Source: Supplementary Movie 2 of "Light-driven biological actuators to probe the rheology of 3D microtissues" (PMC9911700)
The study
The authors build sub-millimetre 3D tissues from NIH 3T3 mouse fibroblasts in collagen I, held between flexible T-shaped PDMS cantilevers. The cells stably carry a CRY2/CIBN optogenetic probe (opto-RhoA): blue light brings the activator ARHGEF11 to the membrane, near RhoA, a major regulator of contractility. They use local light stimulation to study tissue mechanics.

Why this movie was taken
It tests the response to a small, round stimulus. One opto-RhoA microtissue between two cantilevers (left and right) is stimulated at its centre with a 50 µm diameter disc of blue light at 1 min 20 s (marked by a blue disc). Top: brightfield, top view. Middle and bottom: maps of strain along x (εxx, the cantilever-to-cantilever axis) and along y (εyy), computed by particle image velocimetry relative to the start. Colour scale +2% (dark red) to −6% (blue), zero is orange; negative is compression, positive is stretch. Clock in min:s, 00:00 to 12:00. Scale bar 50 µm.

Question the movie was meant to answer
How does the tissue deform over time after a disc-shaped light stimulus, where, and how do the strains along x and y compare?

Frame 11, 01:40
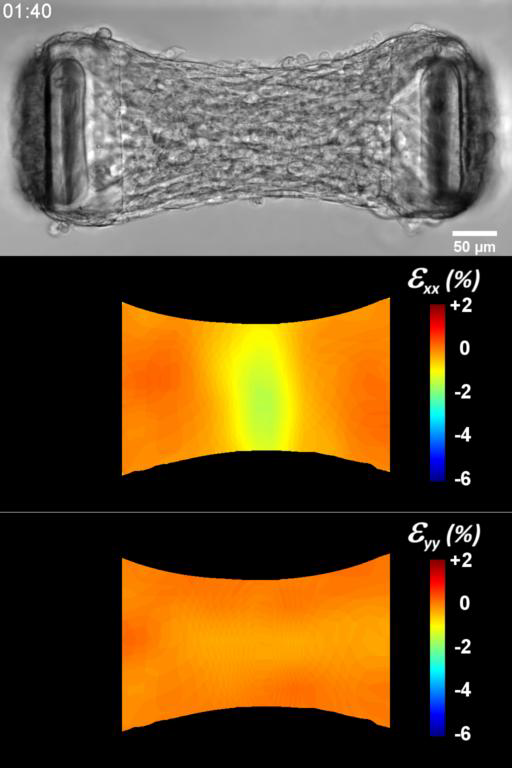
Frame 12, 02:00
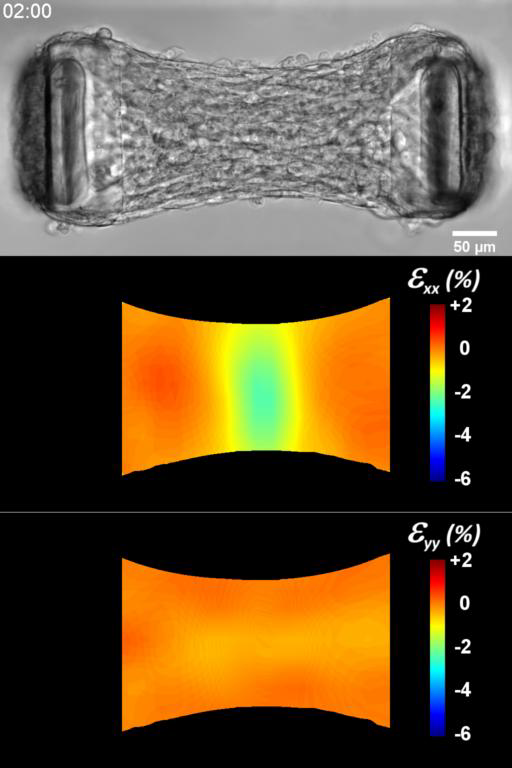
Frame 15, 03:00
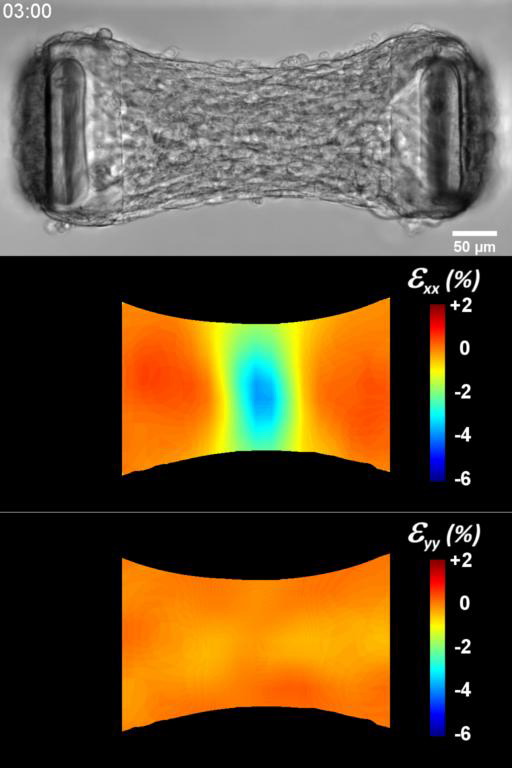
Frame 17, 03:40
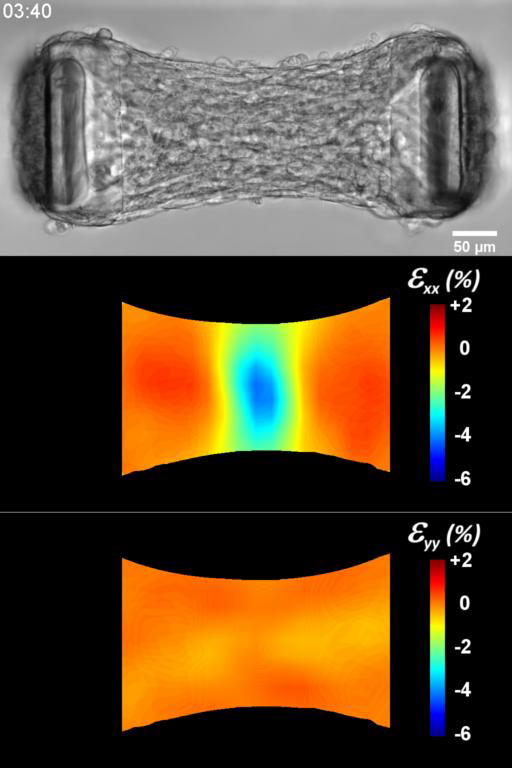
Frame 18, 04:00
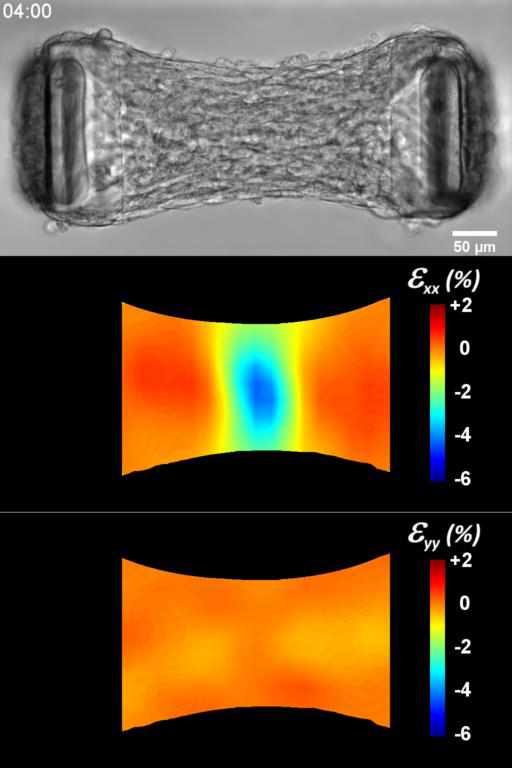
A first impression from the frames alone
A round stimulus gives a strain footprint elongated across the tissue, not along the fibres. Seen: from the first map after light, εxx forms a band much longer in y than in x. Near the peak, by eye against the scale bar, its half-maximum extent along x is only modestly larger than the disc, while along y it reaches both free edges at roughly half the peak value. The deepest core is also taller than wide. Established: light scatter from a disc and strain smoothing should blur similarly in both directions, so neither alone gives this shape. Inference: simple shear-lag reasoning for a tissue stiffer along x predicts that lanes share load over a long distance in x, spreading strain along the fibres. A narrow band crossing all lanes instead suggests strong lateral coupling (high shear resistance relative to lengthwise stiffness), or cross-linking cells and collagen that force unlit border lanes to shorten in register. The notes mention lateral coupling but not that the footprint's orientation constrains the shear-to-axial stiffness ratio.

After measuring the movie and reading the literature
Tall strain band fits an ordinary elastic sheet
A round spot of light makes a band of lengthwise shortening that crosses the whole fibroblast tissue, but an ordinary elastic sheet gives the same shape and a tissue with a disorganised centre shows it too, so the shape does not call for special sideways coupling, although very weak coupling fits poorly.

The key test of cause, an image of where the activator was recruited, does not exist in this paper. What follows separates what is seen from what is modelled.

Seen, in one tissue and one event: a lit disc produces a band of lengthwise shortening 63 µm wide along x and about 130 µm tall out of 138 µm measurable, with free edges at roughly half the central value. Registering the brightfield lane by lane, without the authors' PIV, shows unlit borders closing by 1.45-2.0 µm against 2.8-2.9 µm on the midline. The observation is confirmed. The narrowness along x is mostly map resolution: a 20 µm stripe already gives 60 µm.

The reader argued that a fibre-aligned tissue should spread strain along the fibres, so a band across them points to strong lateral coupling. The orientation does not say this. A contracting disc in any elastic sheet compresses x above and below itself and stretches x to its left and right. In the disorganised centre of Movie 6, εxx is taller than wide and εyy wider than tall in 6 of 6 frames; in Movie 7 the εxx patch lies along the local fibres in 6 of 6 frames. The shape follows the strain component and the edges.

The reader's refuting test was an isotropic sheet with free edges. It passes: 15 of 100 isotropic models fit five measures. They need about 15-20 µm of activation spread and active stress mostly along x. Supp. Fig. 1b, where force has a large offset against stripe width, and Supp. Fig. 4a, where dim light still acts, make such spread plausible (inference).

Against my reading: no model with a sharp disc fits, isotropic or not, and the three best fits have shear stiffness above isotropic, by too small a margin to matter. Movie 7's along-fibre strain patch is about round in 5 of 6 frames.

A weaker form of the claim survives. None of 110 models with shear stiffness at or below a tenth of axial stiffness fits, against 25 of 220 stiffer ones. So lanes are probably not decoupled in this tissue, provided activation spread is 25 µm or less. Active contraction of unlit neighbours, reported in epithelia, is untested.

The source paper plots the shape as a 25-tissue average in Fig. 2d without discussing it, and its authors agreed with a reviewer that this setup cannot separate the forms of anisotropy. The finding is real, already plotted and largely ordinary.

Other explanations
A. Shear coupling above that of an isotropic sheet (the reader's strong claim), about 10%. For: three of the top three models have G/Ex 0.6-1.0. Against: isotropic fits are equally good within tolerance, and even sheets with very weak shear have a tall footprint, so orientation does not constrain the ratio. What survives is weaker: 0 of 110 models with G/Ex <= 0.1 fit, against 25 of 220 orthotropic models with G/Ex 0.2-1.0. That is extent, not orientation, and it assumes activation blur <= 25 µm.
B. Wide activation by scatter or saturation as the MAIN cause, about 8%; as a contributor, likely. For: no unblurred model fits; Supp. Figs 1b and 4a. Against: 30 µm blur makes the x-width 80 µm, too wide.
C. Unlit neighbours contract actively, about 7%. For: seen in opto-RhoA epithelia, and the first map is already full width. Against: not needed by the fits; a passive elastic sheet would also respond at once. Untested here.
D. PIV smoothing alone, under 5%. Against: smaller lane windows (28-42 x 14-21 µm) still show border shortening.

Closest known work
PMC9911700 (source, opened): same experiment; Fig. 2d plots the shape for n = 25 without discussing it. PMC10511242 (eLife 2023, opened): opto-RhoA epithelial doublets and small monolayers; stress attenuates over about three times the distance when it travels perpendicular to mechano-structural polarisation, and receivers respond actively. Same: local RhoA activation transmitted across the polarised axis. Differs: adherent 2D epithelia, stress rather than strain, active coupling and a stray-light control measured. PMC5309899 (optoGEF-RhoA tool) and PMC7500532 (microtissue relaxation): seen in search only, not opened. Left as new: only a model-dependent lower bound on shear coupling in one fibroblast tissue.

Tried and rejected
First digitisation without trimming gave false -6% minima from dark rim pixels; redone. First finite-element run used Gaussian smoothing and mostly gave shorter bands than observed, which went against the generic reading until the stated PIV windows were emulated. The 'stretch' column of a check is contaminated at map margins and its last rows were cut off; a check reran the grid with 430 models. Tolerances there (closing 0.62 ± 0.10, x 63 ± 8 µm, y 130 ± 12 µm, edge 0.52 ± 0.07, εyy/εxx 0 ± 0.12) were my choice. Pure PIV blur was rejected by lane tracking. Searches found no microtissue paper using footprint orientation for a shear-to-axial ratio.

